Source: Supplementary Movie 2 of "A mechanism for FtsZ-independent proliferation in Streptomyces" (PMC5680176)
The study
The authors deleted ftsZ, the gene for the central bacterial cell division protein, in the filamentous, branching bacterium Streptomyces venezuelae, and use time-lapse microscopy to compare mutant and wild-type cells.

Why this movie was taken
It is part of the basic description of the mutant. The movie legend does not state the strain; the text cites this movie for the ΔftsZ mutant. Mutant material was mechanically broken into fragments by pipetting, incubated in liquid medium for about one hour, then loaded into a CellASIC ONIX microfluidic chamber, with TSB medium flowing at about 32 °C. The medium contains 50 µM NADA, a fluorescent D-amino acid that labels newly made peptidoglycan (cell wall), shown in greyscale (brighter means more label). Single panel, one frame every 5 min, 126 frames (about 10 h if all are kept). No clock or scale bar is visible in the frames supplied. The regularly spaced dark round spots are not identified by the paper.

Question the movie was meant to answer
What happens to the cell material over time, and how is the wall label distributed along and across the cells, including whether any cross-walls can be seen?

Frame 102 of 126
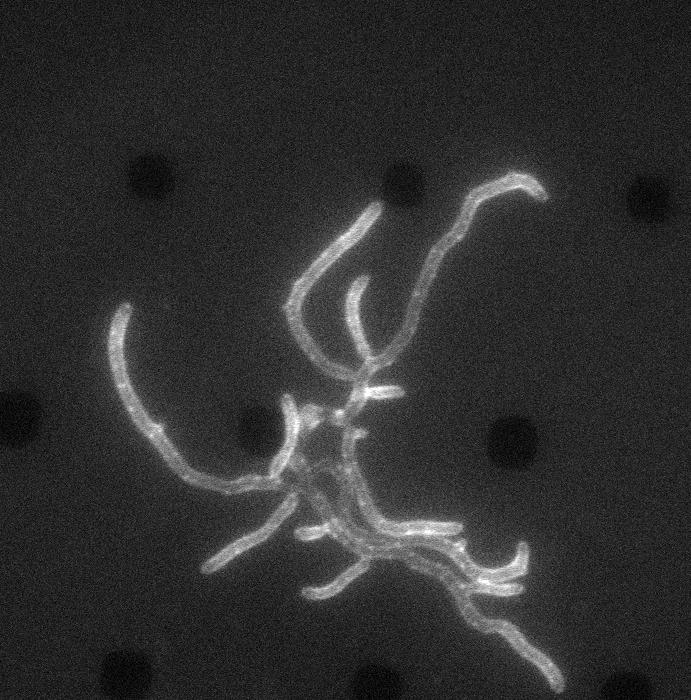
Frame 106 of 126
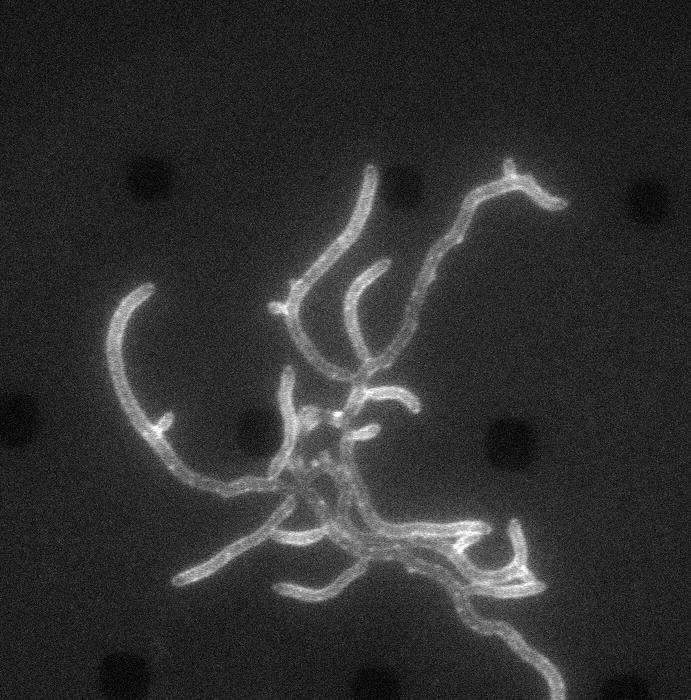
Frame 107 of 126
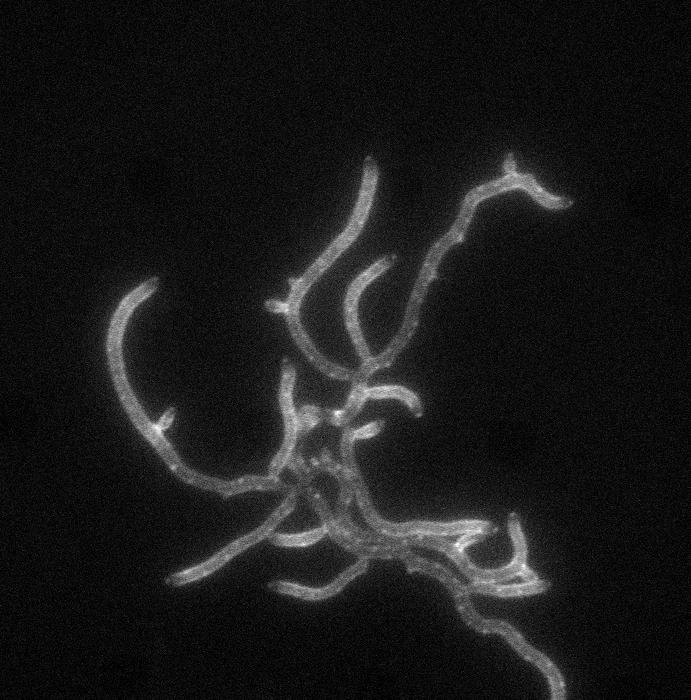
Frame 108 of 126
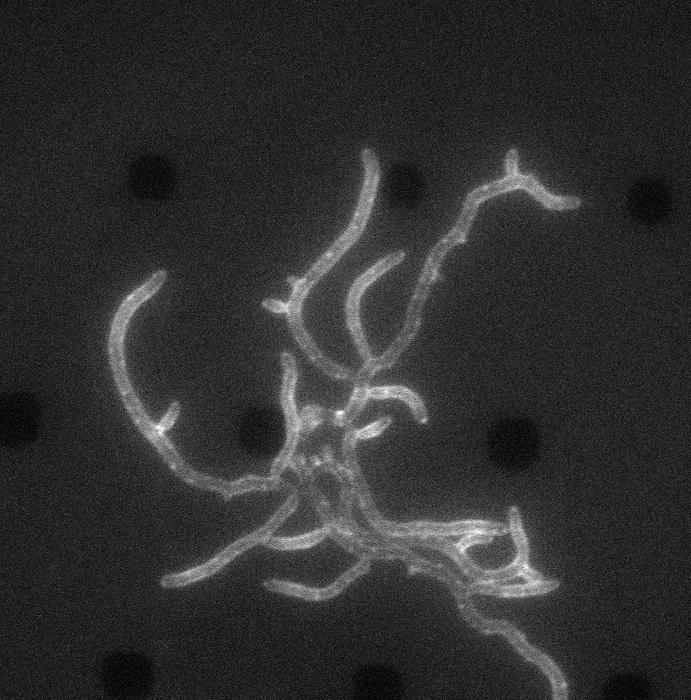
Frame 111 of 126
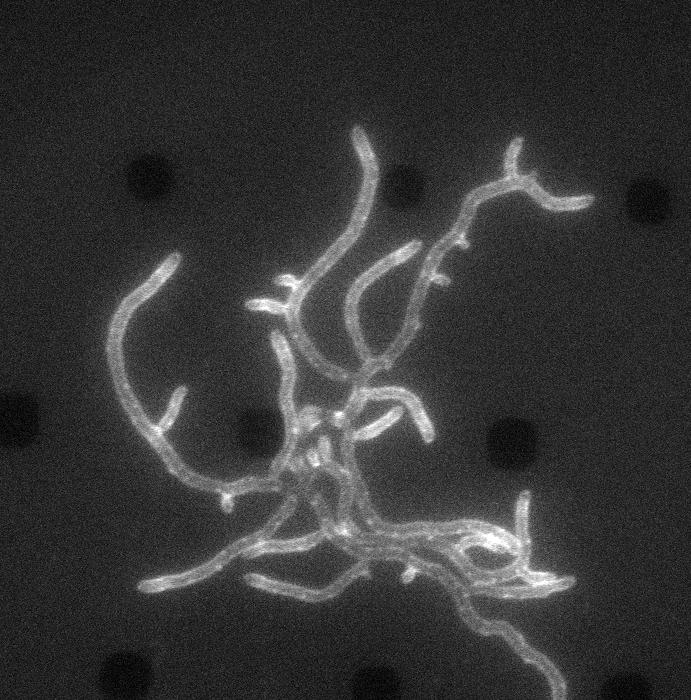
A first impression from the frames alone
Wall made during a one-frame loss of NADA is dim at the tip, then fills with label after the apex has moved on. Seen: at frame 107 the medium and the dark posts lose contrast, yet hyphae advance and end in dim caps. At 108 the medium signal returns, and by 111 that segment matches neighbouring new wall (the earlier notes measured this on two tips). Extreme tips are also often dimmer than the wall behind in frames before the lapse. Known: D-amino-acid probes can enter peptidoglycan by transpeptidase exchange after the wall is laid. Inference: the accidental washout separates wall extension from label uptake. It suggests a subapical zone of remodelling or thickening behind the growing apex, so peak NADA need not mark the site of extension. A tapered or out-of-focus apex could account for the steady dimness, but less easily for the later filling.

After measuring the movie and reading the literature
Bacterial wall keeps gaining dye behind growing tips
In five measured hyphae of one mutant Streptomyces colony, wall formed during a brief loss of the wall dye was dim, then gained label over the next 10-15 minutes while the tip grew on, so dye uptake is not confined to the extreme tip; why it continues is untested.

What cannot be settled comes first. The film has one lapse in one colony. The cause of late labelling cannot be tested without inhibitors, a precursor-route probe or marks on the wall. The only other usable lapse, a partial one in Movie 3, gave no clear dim cap.

Streptomyces hyphae lengthen at their tips, and here the medium carries NADA, a fluorescent D-amino acid that marks the wall. At frame 107 the dye in the medium almost vanished (31-35 to 12) and was back at 108, while hyphae stayed bright. Hyphae kept growing and ended in dim caps.

In 5 of 5 quantified hyphae, wall reached by the apex during the lapse gained label after the apex had moved on; the mean rose from 441 at frame 107 to 1706 at 110. The dim stretch already had full tube width at 108, and old-wall width did not change, so neither a narrow tip nor focus explains it alone. If NADA entered only at the apex, a dark band should have persisted. The expected dip was 0.21-0.75; the observed dips were 0.08-0.17, below prediction in all five. The margin is narrow in one hypha, D, if blur was heavy.

Several results limit the claim. Undisturbed wall also fills for about three frames, so the lapse only delayed, by about one frame, what always happens. Old wall lost 15-21% of its signal at 108 and did not recover, perhaps by bleaching, so dimmer neighbours helped the cap to match. Fits place blur at its bound, so part of the steady dim tip is optical. A slight residual dip behind the apex, which seemed to mark strongest uptake, is no larger than ordinary variation and is withdrawn.

Seen, then: uptake in this colony extends behind the extreme tip, to about 20-25 px. The gradient also appears in 4 of 4 hyphae of Movie 3. Untested: whether this is exchange into finished wall or continued insertion; both models fit equally. That peak label and site of extension differ is plausible but not shown.

The source paper uses NADA only for cross-walls. The principle is known. In mycobacteria NBD-D-amino acids enter mainly by L,D-transpeptidase exchange, with a gradient from the growing pole, and apical synthesis followed by lateral modification is the stated model for tip growth. What remains new is live timing in a Streptomyces mutant, worth a deliberate washout.

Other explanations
1. Continued insertion or thickening just behind the apex, without exchange. Predicts the same filling; insertion and saturable-uptake models fit equally (rms 0.064 vs 0.063). Not excluded, 0.4.
2. Taper or blur only. For: FWHM is narrow within 5 px of the edge and fitted blur is large. Against: full width with dim signal, and no lasting band in 5 of 5. As whole explanation 0.1; as contributor to the steady dim tip, likely.
3. Bleaching or illumination change near 107-108. For: lasting 15-21% loss of old-wall label while medium recovered. Against as sole cause: cannot brighten a cap 4-fold. As confounder about 0.6; label turnover is the alternative.
4. Loosely bound or intracellular NADA refilling. Hyphal signal hardly fell at 107, which speaks against; not directly excluded, 0.1.
5. Stretching of wall within the apical zone, moving labelled wall forward into the dim cap. No fiducials; not excluded, 0.15 as a contributor.
6. Refocusing. Old-wall FWHM unchanged, 15-16 px in A at 105-109, 0.03.

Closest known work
Nearest: PMC6191288 (opened in passages). In Mycobacterium smegmatis NBD- and TAMRA-D-amino acids are mainly exchanged into wall by L,D-transpeptidases, and label occurs along sidewall without detected expansion. Same: label need not mark extension. Differs: mycobacterium, defined probes and mutants.
PMC6231781 (opened in passages): 2-min FDAA pulses give a gradient from the growing pole, dependent on LDTs; pulse-chase separates new from old wall.
PMC7300013 (opened in passages): S. coelicolor; two sacculus tips had a strikingly less dense apex; it states the model of apical synthesis with later L,D-transpeptidase modification of lateral wall. Static.
PMC5628581 (opened in passages): sequential FDAA labelling of S. venezuelae resolves polar synthesis at 15 min per colour; no refilling in passages read.
PMC9040799, PMC13432765 (opened in passages): Streptomyces tip-wall remodelling; no matching measurement in passages returned.
Left as new: live, fixed-position timing of NADA filling behind tips in 5 hyphae of one S. venezuelae mutant colony across an accidental lapse.

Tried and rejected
Residual dip as a marker of peak uptake: rejected, not above ordinary variation in A, B, E; D and F had no usable null. Lamp failure, duplicate frame, defocus. Taper as sole cause. Separating insertion from saturable uptake by fitting: equal fit, unstable rates, blur at bound. Edge tracking: first script crashed; later version failed for C and some frames of B and D; C not quantified and wrong frames not used for widths. Flicker correction from medium overcorrects frame 106; gentler factor used in fits and a check uses only frames away from the lapse. Movie 3 frame 61: medium fell only from about 17 to 13, no clear cap. Movie 3 frame 13: a fuller lapse but before outgrowth, not usable.

